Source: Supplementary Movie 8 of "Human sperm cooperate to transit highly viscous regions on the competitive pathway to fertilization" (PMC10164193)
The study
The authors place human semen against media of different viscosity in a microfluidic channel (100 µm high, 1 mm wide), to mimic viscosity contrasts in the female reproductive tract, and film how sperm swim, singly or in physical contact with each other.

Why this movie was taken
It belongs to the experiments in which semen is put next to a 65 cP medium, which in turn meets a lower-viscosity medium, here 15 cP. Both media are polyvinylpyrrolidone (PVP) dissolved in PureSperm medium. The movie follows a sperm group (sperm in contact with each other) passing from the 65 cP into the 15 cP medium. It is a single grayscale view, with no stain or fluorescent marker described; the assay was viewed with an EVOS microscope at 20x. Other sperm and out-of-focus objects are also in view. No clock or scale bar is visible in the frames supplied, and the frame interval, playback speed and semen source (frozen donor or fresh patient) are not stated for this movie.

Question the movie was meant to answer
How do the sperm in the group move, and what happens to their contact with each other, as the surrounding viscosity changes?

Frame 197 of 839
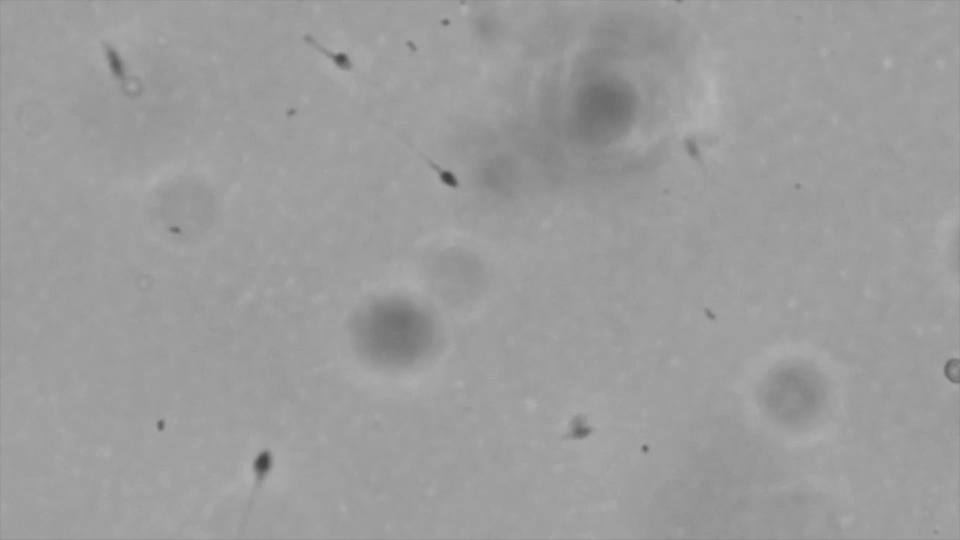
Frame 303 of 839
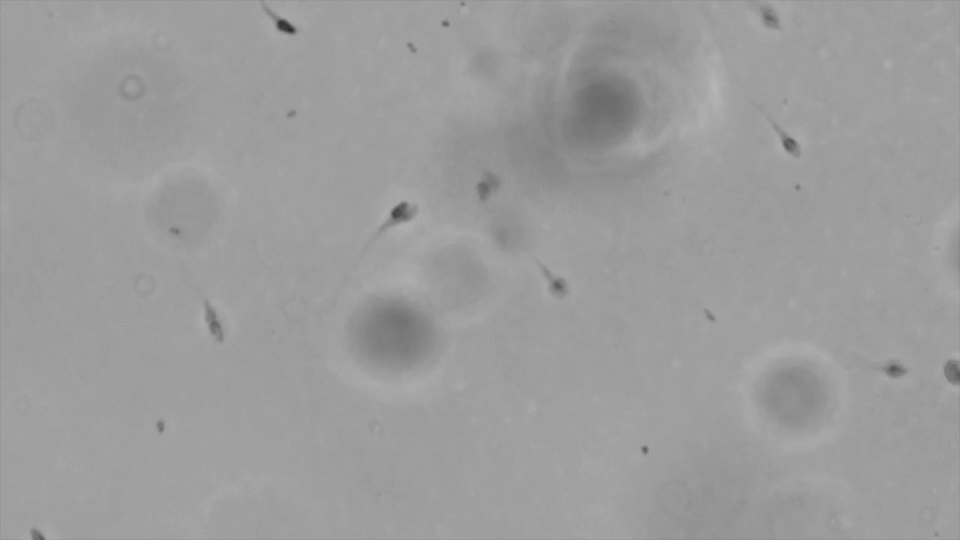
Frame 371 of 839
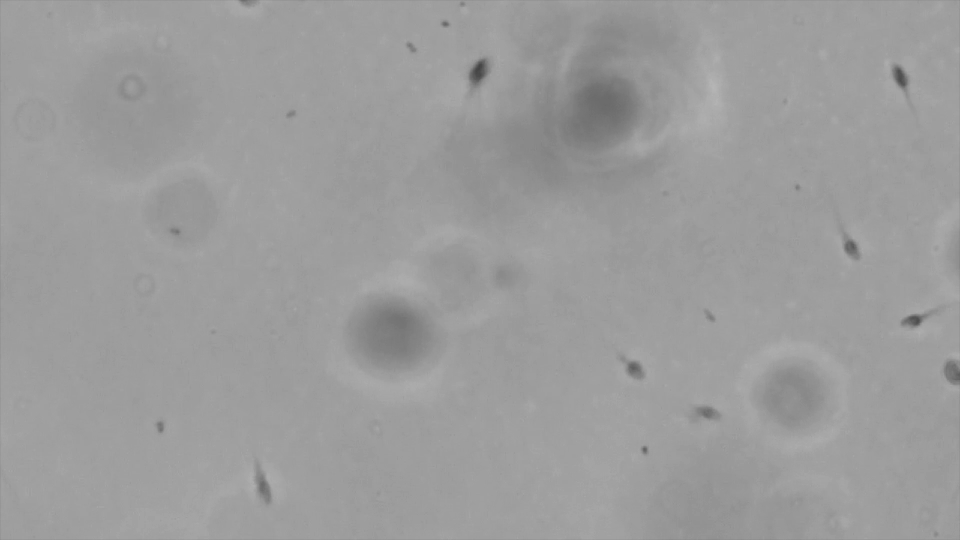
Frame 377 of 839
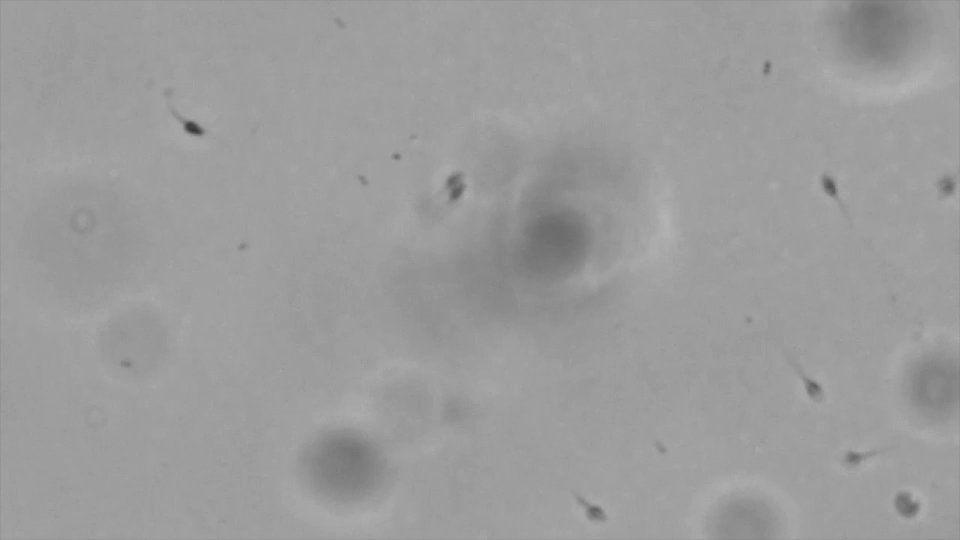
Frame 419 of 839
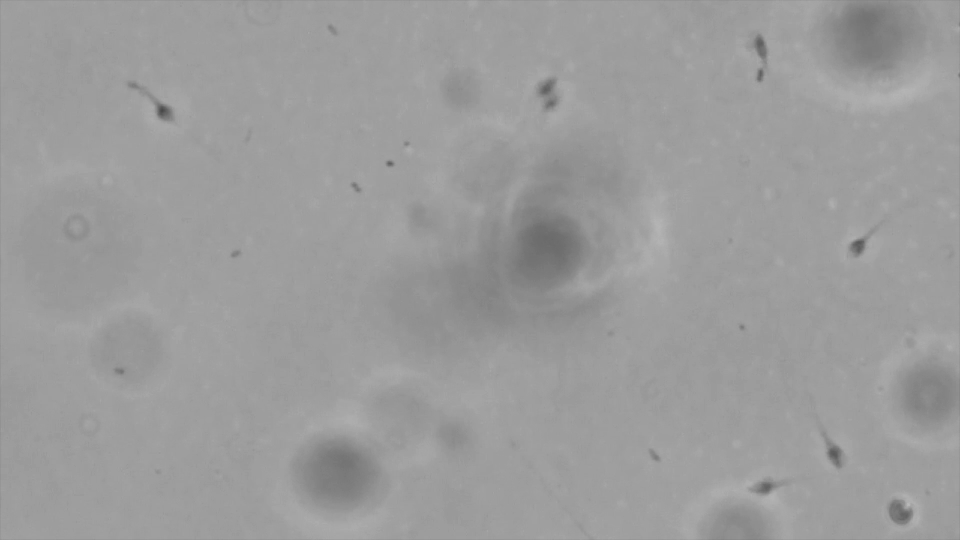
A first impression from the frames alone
One sperm travels persistently tail-first with a short, thick tail ending in a loop. Seen in frames: its head points one way while the cell retreats the opposite way relative to fixed debris, over most of this span. The tail looks short and thick, with a hook or loop at its end at 384-419. Stationary debris excludes bulk flow. Inference: the flagellum is probably folded into a hairpin whose free distal end beats on the head side and pushes the bend forward. This would be steady reversed swimming by a morphological variant. A reversed bend-wave direction is less likely but not excluded.

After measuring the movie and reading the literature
One sperm swims backwards, tail probably folded
One human sperm in this movie moves steadily with its head at the rear, most likely because its tail is folded back like a hairpin, a known kind of abnormal sperm; a second and clearer one appears in another movie of the same paper.

A sperm normally travels head first. The one cell flagged here does the opposite for as long as it can be followed. In three stretches separated by stage moves its short dark shaft leads and its head trails: mean cosine between shaft and velocity is 0.95, 0.99 and 0.89 over 78, 22 and 16 frames, measured against nearby debris. Of 39 moving tracks in the movie, the only two strongly positive ones are this cell; the next scores 0.16. Flow and stage drift are excluded. The observation stands.

The mechanism is less secure than the motion. A folded tail should leave its free end on the head side. By eye a faint line is there at 309-313, 381, 415-419 and 433-441. But an objective line test, which finds the tails of six ordinary sperm in 70-100% of frames, finds it well only in the middle stretch (86% of 22 frames), against 44% of 59 and 38% of 16 in the others, where chance is about a third. Out-of-focus swinging could explain this, but that is inference. The lengths fit: out to the knob, back, and on along the line gives 130-155 px, near the 140 px of the one normal tail measured.

The best support comes from Movie 9. There one sperm carries a hook ahead of its head that bends into a long undulating tail trailing past it, and the cell moves hook-first. That is 1 of 5 other movies opened; viewed detector hits in Movies 1, 10 and 11 were ordinary cells, pairs or linking errors.

The reported loop at 384-413 is partly a background ring, which moves with the debris; a knob remains in other frames.

I put a hairpin at 80%, a short or coiled tail at 12%. The beat direction is unresolved. Whether viscosity causes the fold is untested: the cell is already folded when first seen.

The source paper's four main figures, setup figure, supplementary captions and searched text do not mention it. The kind is known: mouse sperm lacking ODF4 have hairpin flagella and progress backward, and annulus defects give hairpins in mice and bent sperm in men. What is left is single human examples in PVP: a familiar abnormal sperm passing by, with little bearing on cooperation.

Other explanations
1. Short, coiled or truncated tail, propelled in some other way: about 12%. For: the knob at the tip, and the weak line test in two of three stretches. Against: head-side line in 377-419 (86% of 22 frames) and the Movie 9 cell.
2. Reversed (tip-to-base) wave on a straight full-length tail: about 4%. Against: the leading shaft is only 40 px and ordinary tails are readily detected by the same test.
3. A second sperm whose tail passes under the head: about 3%. Against: recurs in separated stretches, no second head seen.
4. Drift, stage motion or flow: under 1%. Debris is stationary and other sperm point where they go.
Cause (abnormal or immature sperm, osmotic or freeze-thaw damage, or viscous loading): cannot be told; already folded when first seen.

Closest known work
Nearest: PMC9941515 (opened in passages). Odf4-null mouse sperm have 180-degree hairpin flagella with retained cytoplasm, an immotile midpiece and motile principal piece, and progress backward on video; 6.3% of wild-type sperm after mating were hairpins too; it says bent flagella are among the commonest abnormalities in infertile men. Same: hairpin plus backward progress. Differs: mouse knockout, no viscous medium. Left as new: only single human examples in PVP.
PMC11648301 (opened in passages): review; annulus defects give hairpin sperm in mice and bent sperm in men. Same shape; Sept4-null sperm there are immotile.
Abstracts only: PMC5095606 (Slc22a14); PMC3098850 (Drosophila sperm swim backwards, a different setting).
Established knowledge, not opened: the 'distal midpiece reflex' of bull semen, described as swimming backwards.

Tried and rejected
First line test: head side above both flanks in 14%, 77% and 31% of frames; the third stretch showed no difference (Wilcoxon p = 0.90) and debris lay in a flank in the first. Redone with debris masked and six ordinary sperm as controls: 44%, 86%, 38% against 70-100%. Cell-centred averaging did not show the distal tail. Positive detector hits elsewhere were viewed: Movie 11 (0.78, 0.76, 0.50, 0.37) are mis-linked tracks, touching heads or forward cells; Movie 1 (0.67, 0.30) are pairs moving head-first with tails trailing; Movie 10 (0.70, 25 px) is a bright cell with a straight tail, head to the left and displacement to the left, i.e. not tail-first. In Movie 3 five of six tracks share one drift of about 0.29 px/frame. The detector was not successfully run on Movie 9: a check gave no output and it was then examined by eye and by a manual track.

